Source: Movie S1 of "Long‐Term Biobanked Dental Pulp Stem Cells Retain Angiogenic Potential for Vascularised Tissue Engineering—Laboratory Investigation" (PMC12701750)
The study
The authors thaw human dental pulp stem cells (DPSCs) stored frozen for 7–8 years and test their behaviour in blood-vessel-related assays, in culture dishes, on chick embryo membranes, in a microfluidic chip and in hydrogels.

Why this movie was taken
It belongs to the chip experiment. DPSCs kept in ordinary growth medium were mixed with human umbilical vein endothelial cells (HUVECs) at 1:5 in a fibrin gel, under gravity-driven flow; more HUVECs were added to the medium channels on day 3. Imaging was after 6 days. Green: Calcein AM, which labels live cells of both types, so it does not tell them apart. Red: 4-µm fluorescent beads, standing in for red blood cells, loaded upstream in the medium channels. Confocal z-stacks; large face-on view, with side-on sections along the crosshair lines at right and bottom. Scale bar 250 µm. The stated interval is 5 s (caption) or 7 s (methods) over 3 min; the printed clock runs from about 16 to 32 s in the frames checked, which does not obviously match.

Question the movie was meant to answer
How are the cells arranged in the gel, and where, if anywhere, do the beads go?

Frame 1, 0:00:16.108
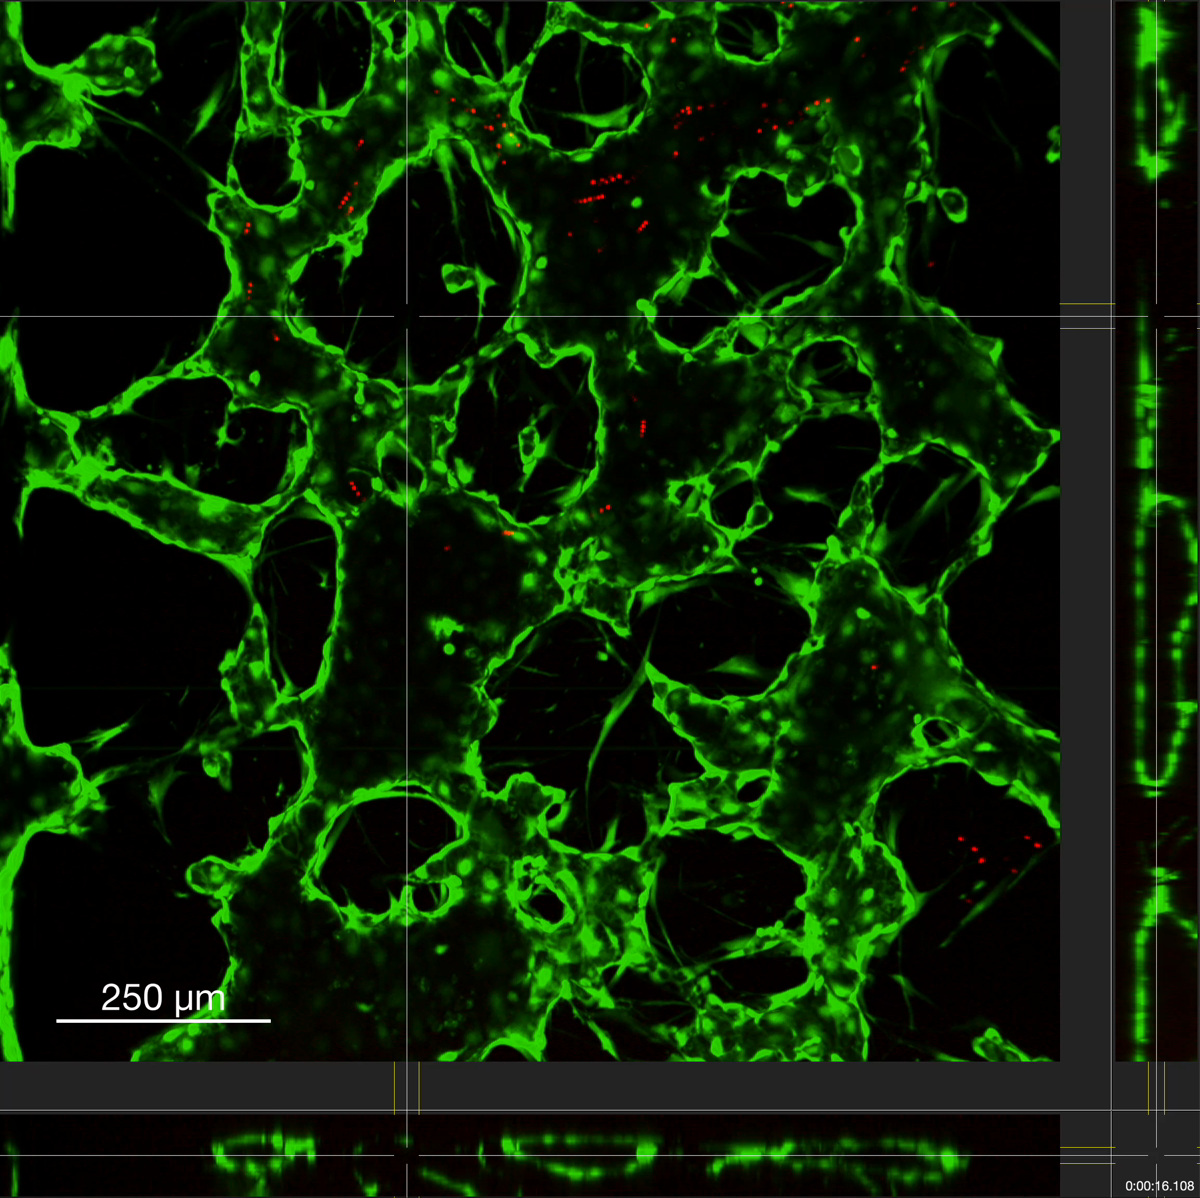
This is a self-assembled microvascular bed. In such fibrin co-cultures, endothelial cells typically join into cords and hollow them into lumens, while stromal cells support them with growth factors and matrix and can settle against the walls as pericyte-like cells. The HUVECs added on day 3 probably line the channels and help open the vessels to them. The beads now test whether the lumens connect to the medium channels, carry flow and retain particles.

By day 6 the network is live and extensively interconnected: calcein-retaining cells form continuous walls around islands of gel, and the side sections cut these walls as closed, flattened rings around dark interiors, so many segments are hollow tubes rather than solid cords. Some are over 100 µm wide, far broader than capillaries. The speckled areas between walls are probably endothelial cells of the floor or roof. Thin, spindle-shaped cells cross the gel islands; they could be DPSCs, but calcein cannot exclude endothelial sprouts.

Most beads lie within the lumens, so at least the upper branches are reachable from a channel. Their short dotted rows suggest single beads caught repeatedly while moving, though one frame cannot prove flow. A few beads at lower right overlie a gel island, from leakage or from a lumen at another depth.

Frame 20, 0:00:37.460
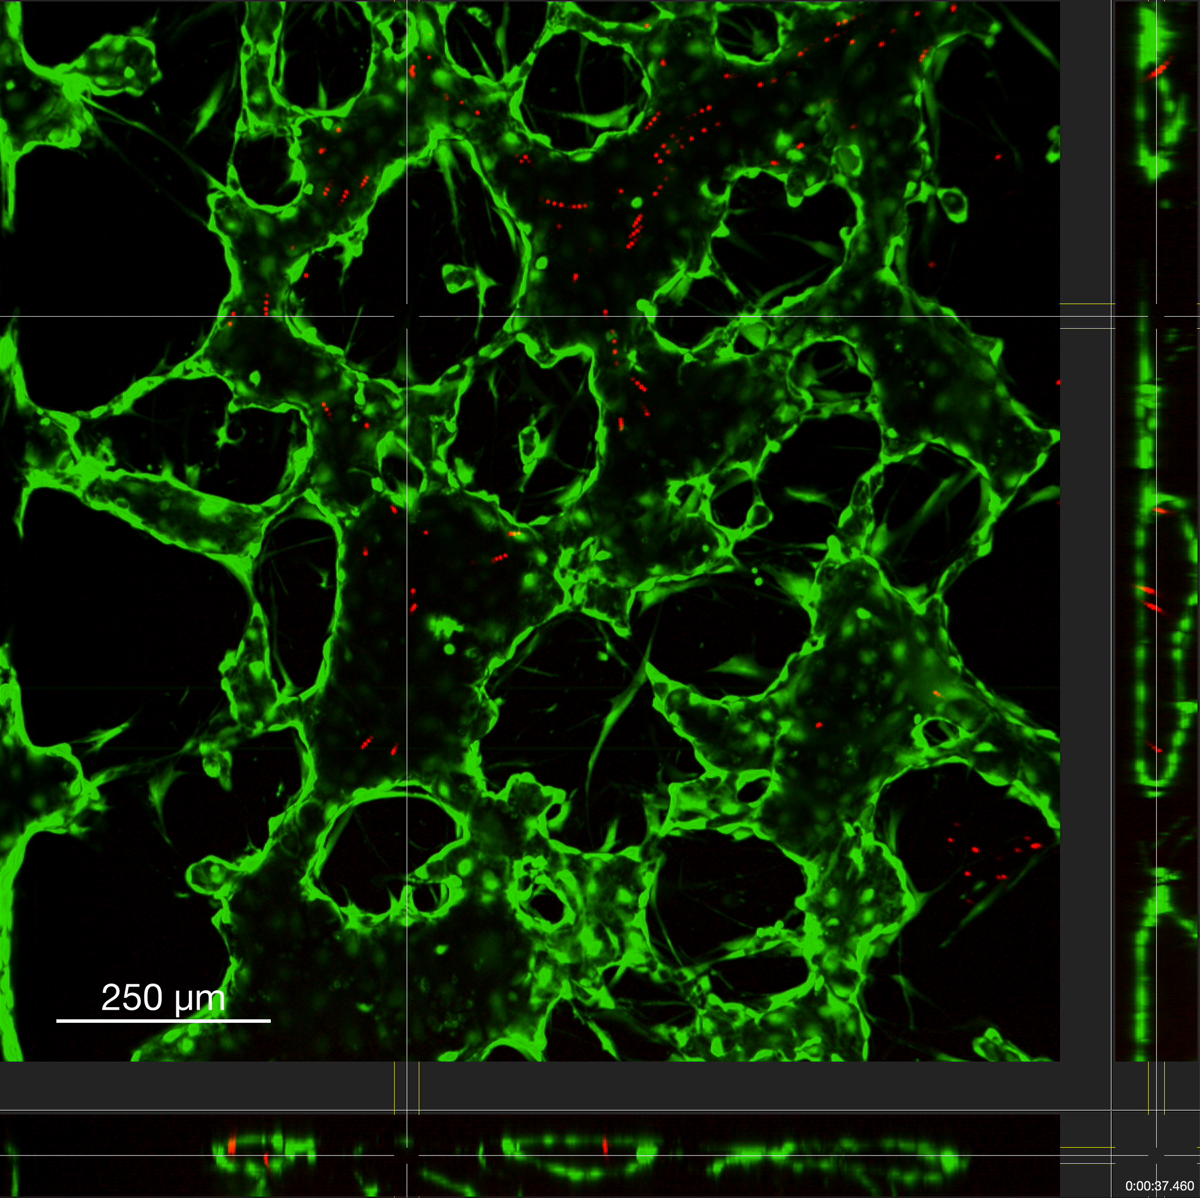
Fluid is now clearly carrying beads downward through the network. Within about 21 s the bead pattern in the upper lumens has been replaced, while the vessel walls have not moved. Diffusion would shift a 4-µm bead by only a micrometre or two in 5 s. Each dotted row is probably one bead caught at successive depths. Because the face view spans only about a fifth of the scanned depth, a row is laid down in about a second, and its dot spacing implies roughly 20–60 µm/s in the wide upper vessel, probably driven by the gravity head.

Both side sections now cut beads inside the wall rings, confirming that they occupy true lumens. In the broad central-left vessel, a bead pair can probably be followed through several stacks, descending at about 11–17 µm/s to just above the lower gel island, so its connections are open. The lowest lumens still show none, so they may be poorly connected, slow-flowing or simply not yet reached. A separate, sparse stream brings beads into the broad lower-right vessel from the right edge of the view; one enters at about 14–18 µm/s, while another deeper in makes only 3–5 µm/s.

The lower-right cluster persists over its gel island with more beads. No section crosses it, so leakage and a vessel at another depth both remain possible.

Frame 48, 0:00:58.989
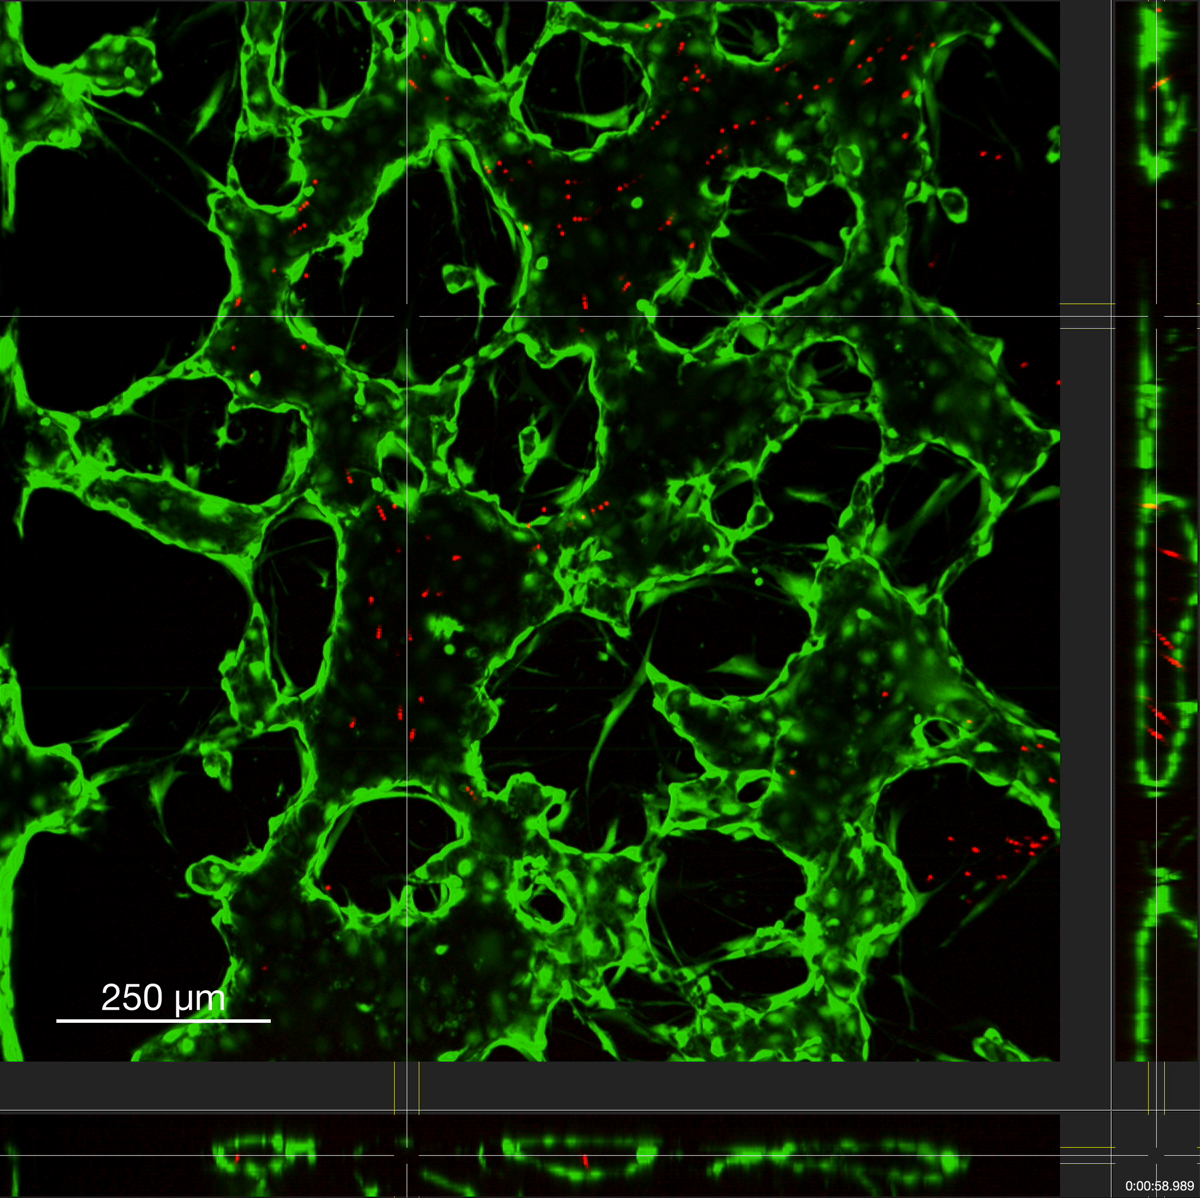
Beads keep running downward, and the branches seem to drain into the broad central-left vessel. Bead groups in the passages on either side of the middle gel islands probably advance from stack to stack, about 5.4 s apart, toward that vessel. One likely pair moves roughly 100 µm in a step, nearly 20 µm/s, supporting pressure-driven flow. The match is tentative because beads look alike. Beads are now more numerous in the central-left vessel, and its side section shows several inside the wall ring. A lone bead now lies in the lowest left lumen, so that region is reachable, though sparsely supplied. The walls hold their shape, acting as fixed conduits over these seconds.

In the lower-right cluster, several beads have stayed within about a micrometre of the same place for 21 s while others have joined them from the right. A 4-µm bead free in still fluid would wander about 3 µm in that time, so free flow at another depth and a simple stagnant pocket are both less likely; they are probably leaked beads lodged in or against the gel.

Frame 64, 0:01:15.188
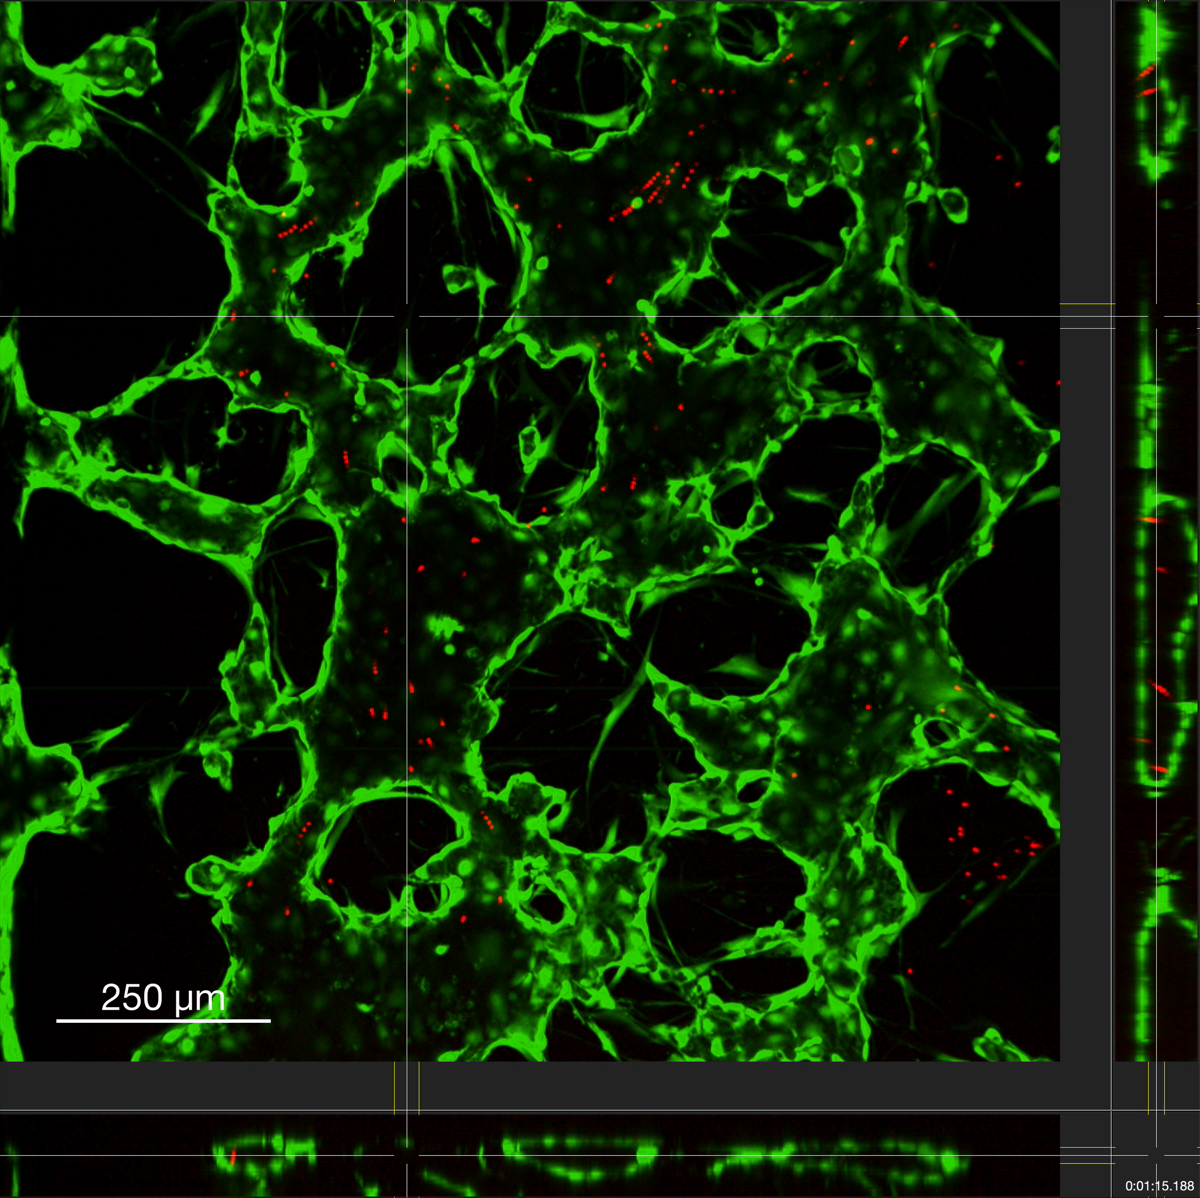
The network now carries beads beyond the broad central-left vessel, with flow apparently dividing around the lower gel island. Dotted rows enter the passages on both sides of it, and beads appear just downstream, so the lowest lumens are perfused after all, only later or more sparsely than the upper ones. In the wide upper vessel, several rows run side by side along its axis, as expected of laminar flow. Their dot spacing suggests roughly 25–65 µm/s, mostly near 40 µm/s, if each row is one bead swept through the thin depth of this view in about a second. A few beads stay put at the walls, including below the middle gel island, probably stuck to endothelium.

The lower-right cluster keeps its resting core, while new beads arrive from the right edge of the view, pass beneath the vessel above and stop; another lies farther down. Since fibrin pores are typically much smaller than 4 µm, these beads probably travel along a gap in the gel fed by a leak, or through a poorly labelled lumen, and lodge where it narrows, though this depth is not sectioned.

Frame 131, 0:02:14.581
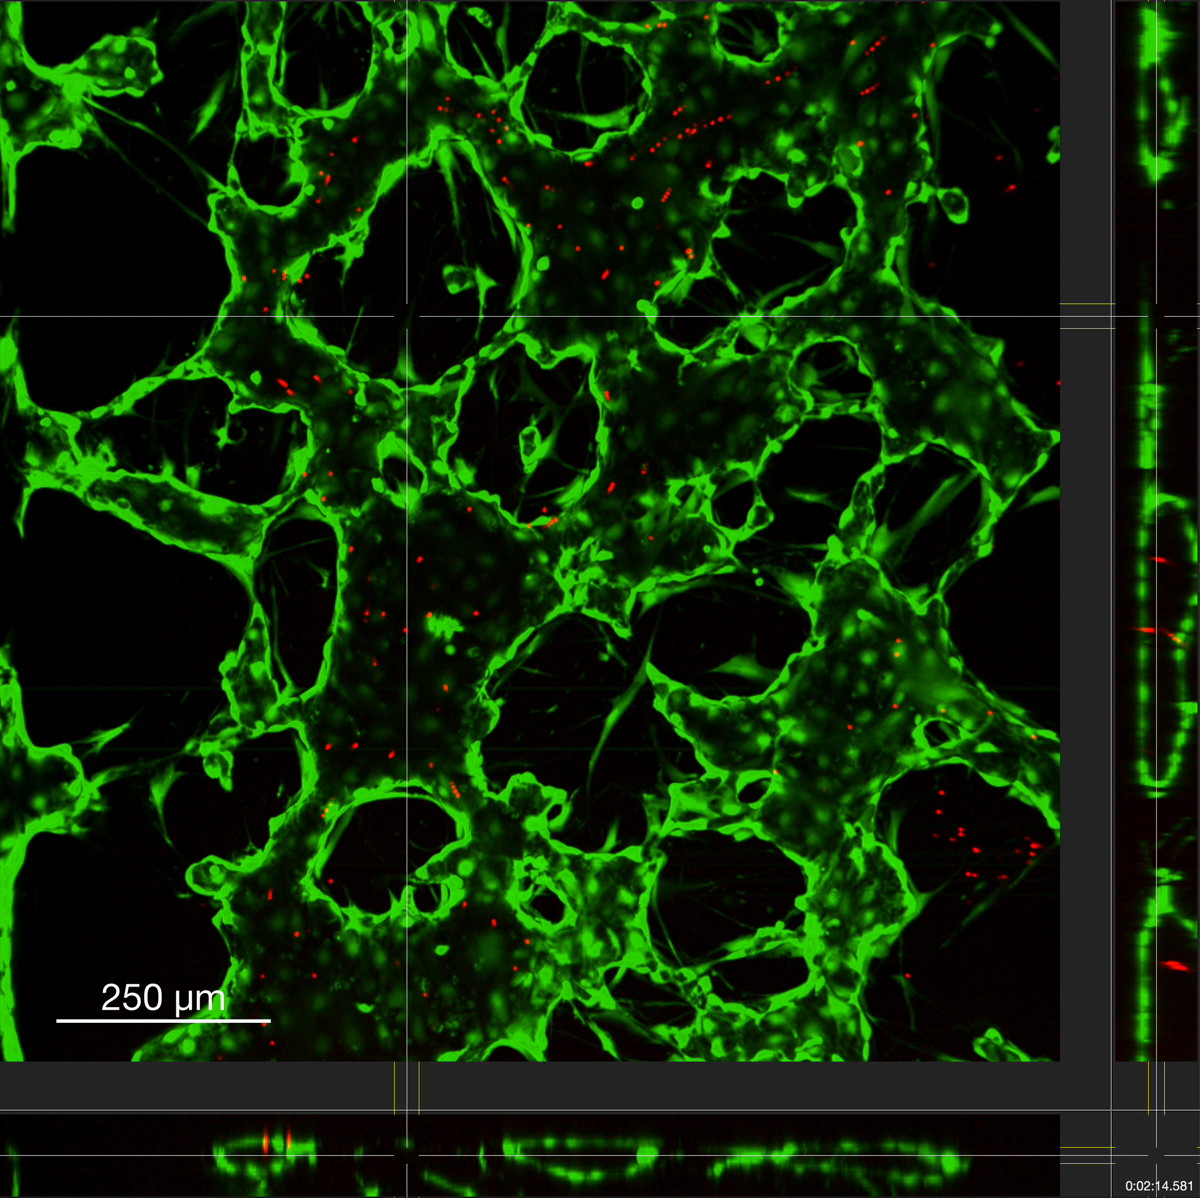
The network goes on perfusing, and over this minute the beads spread deeper into it. The lowest lumens now hold a scattering of beads well past the lower gel island, and the side section shows one beneath the vessel wall there, so flow passes into and beyond this region. Likely matches between the last two stacks still run downward, at about 9 µm/s for a group in the left branch. Tilted bead traces in the broad central-left vessel give from about 11 µm/s down to 1–3 µm/s, slowest beside the wall. A long dotted row in the upper vessel suggests 35–40 µm/s from its dot spacing. Such unevenness is expected where branches differ in width and resistance, and beads near walls lag.

Two beads have stayed on the wall below the middle island and others are arriving beside them, while one creeps down along the right-hand island at about 3 µm/s, probably in slow near-wall fluid. The lower-right cluster has barely grown, and its beads hold position to about a micrometre, so inflow there has nearly stopped and these beads are lodged rather than floating. The walls stay in place, with no visible rupture.

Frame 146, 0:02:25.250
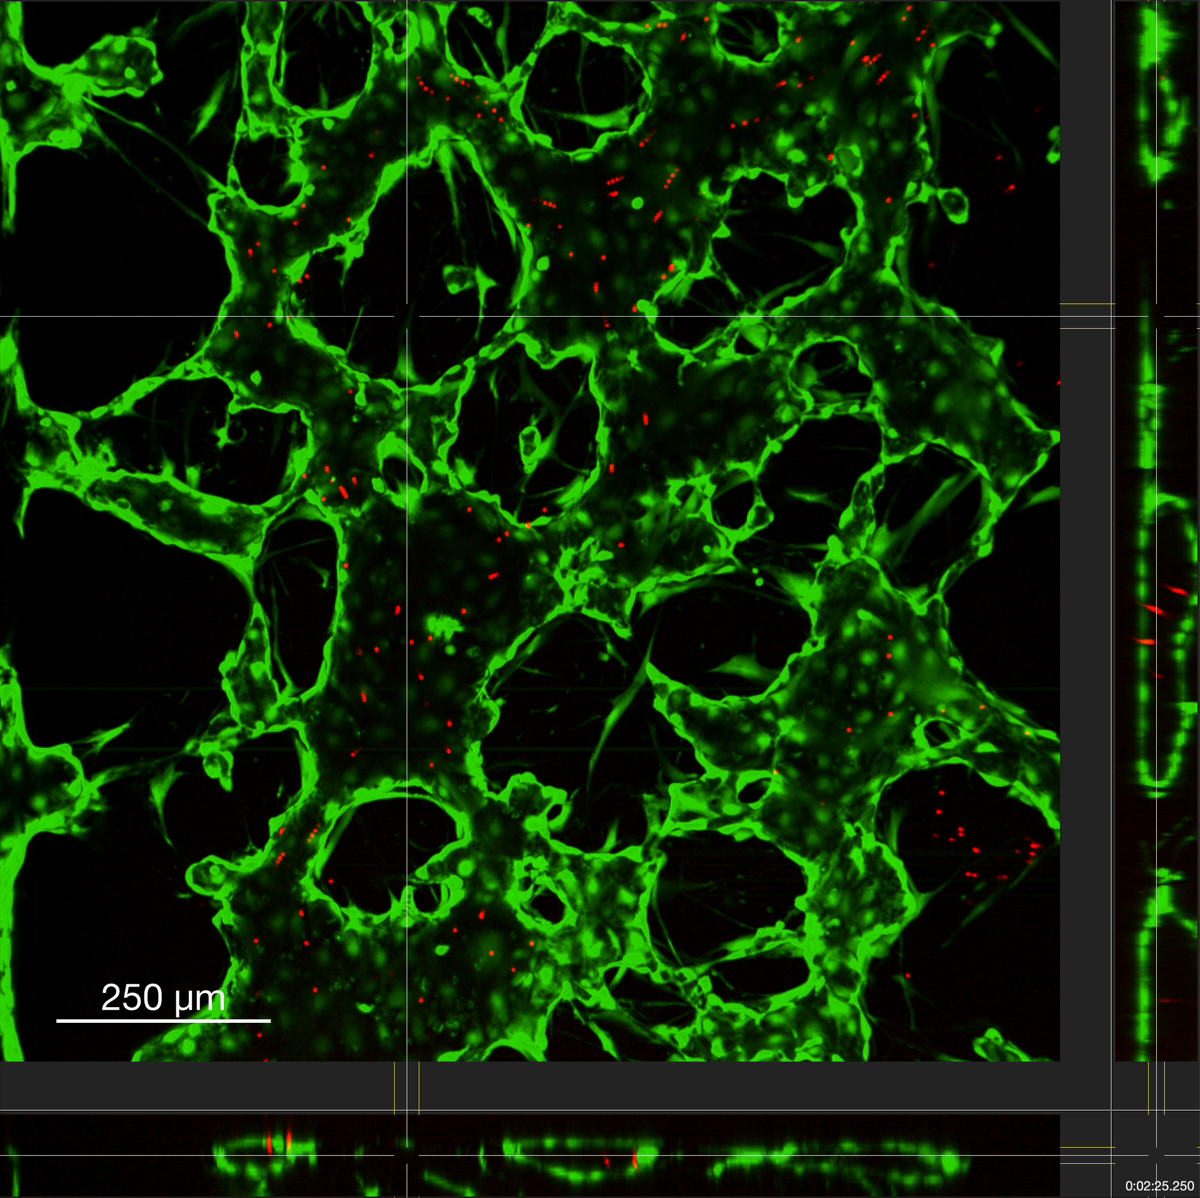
Flow through the network is traceable and consistently downward, because a small bead group can probably be followed through three successive stacks. In the left branch it advances roughly 70 µm per 5.3 s step, about 13 µm/s, into the neck above the broad central-left vessel. Inside the broad vessel, a likely match covers only about 6 µm/s, as expected if a wider cross-section slows the flow, though depth also matters. Beads also descend past the right side of the middle island, the one along its wall lagging.

Beads close to walls are often slow rather than stuck: one beside the right-hand island still creeps at about 2–3 µm/s, and part of the group below the middle island has left. This suggests slow near-wall flow or brief contact rather than firm adhesion, although two beads below that island and several in the left branch do stay.

Beads again appear inside the central ring of the horizontal section, confirming that its lumen carries them. The lower-right cluster is unchanged, as expected of lodged beads.

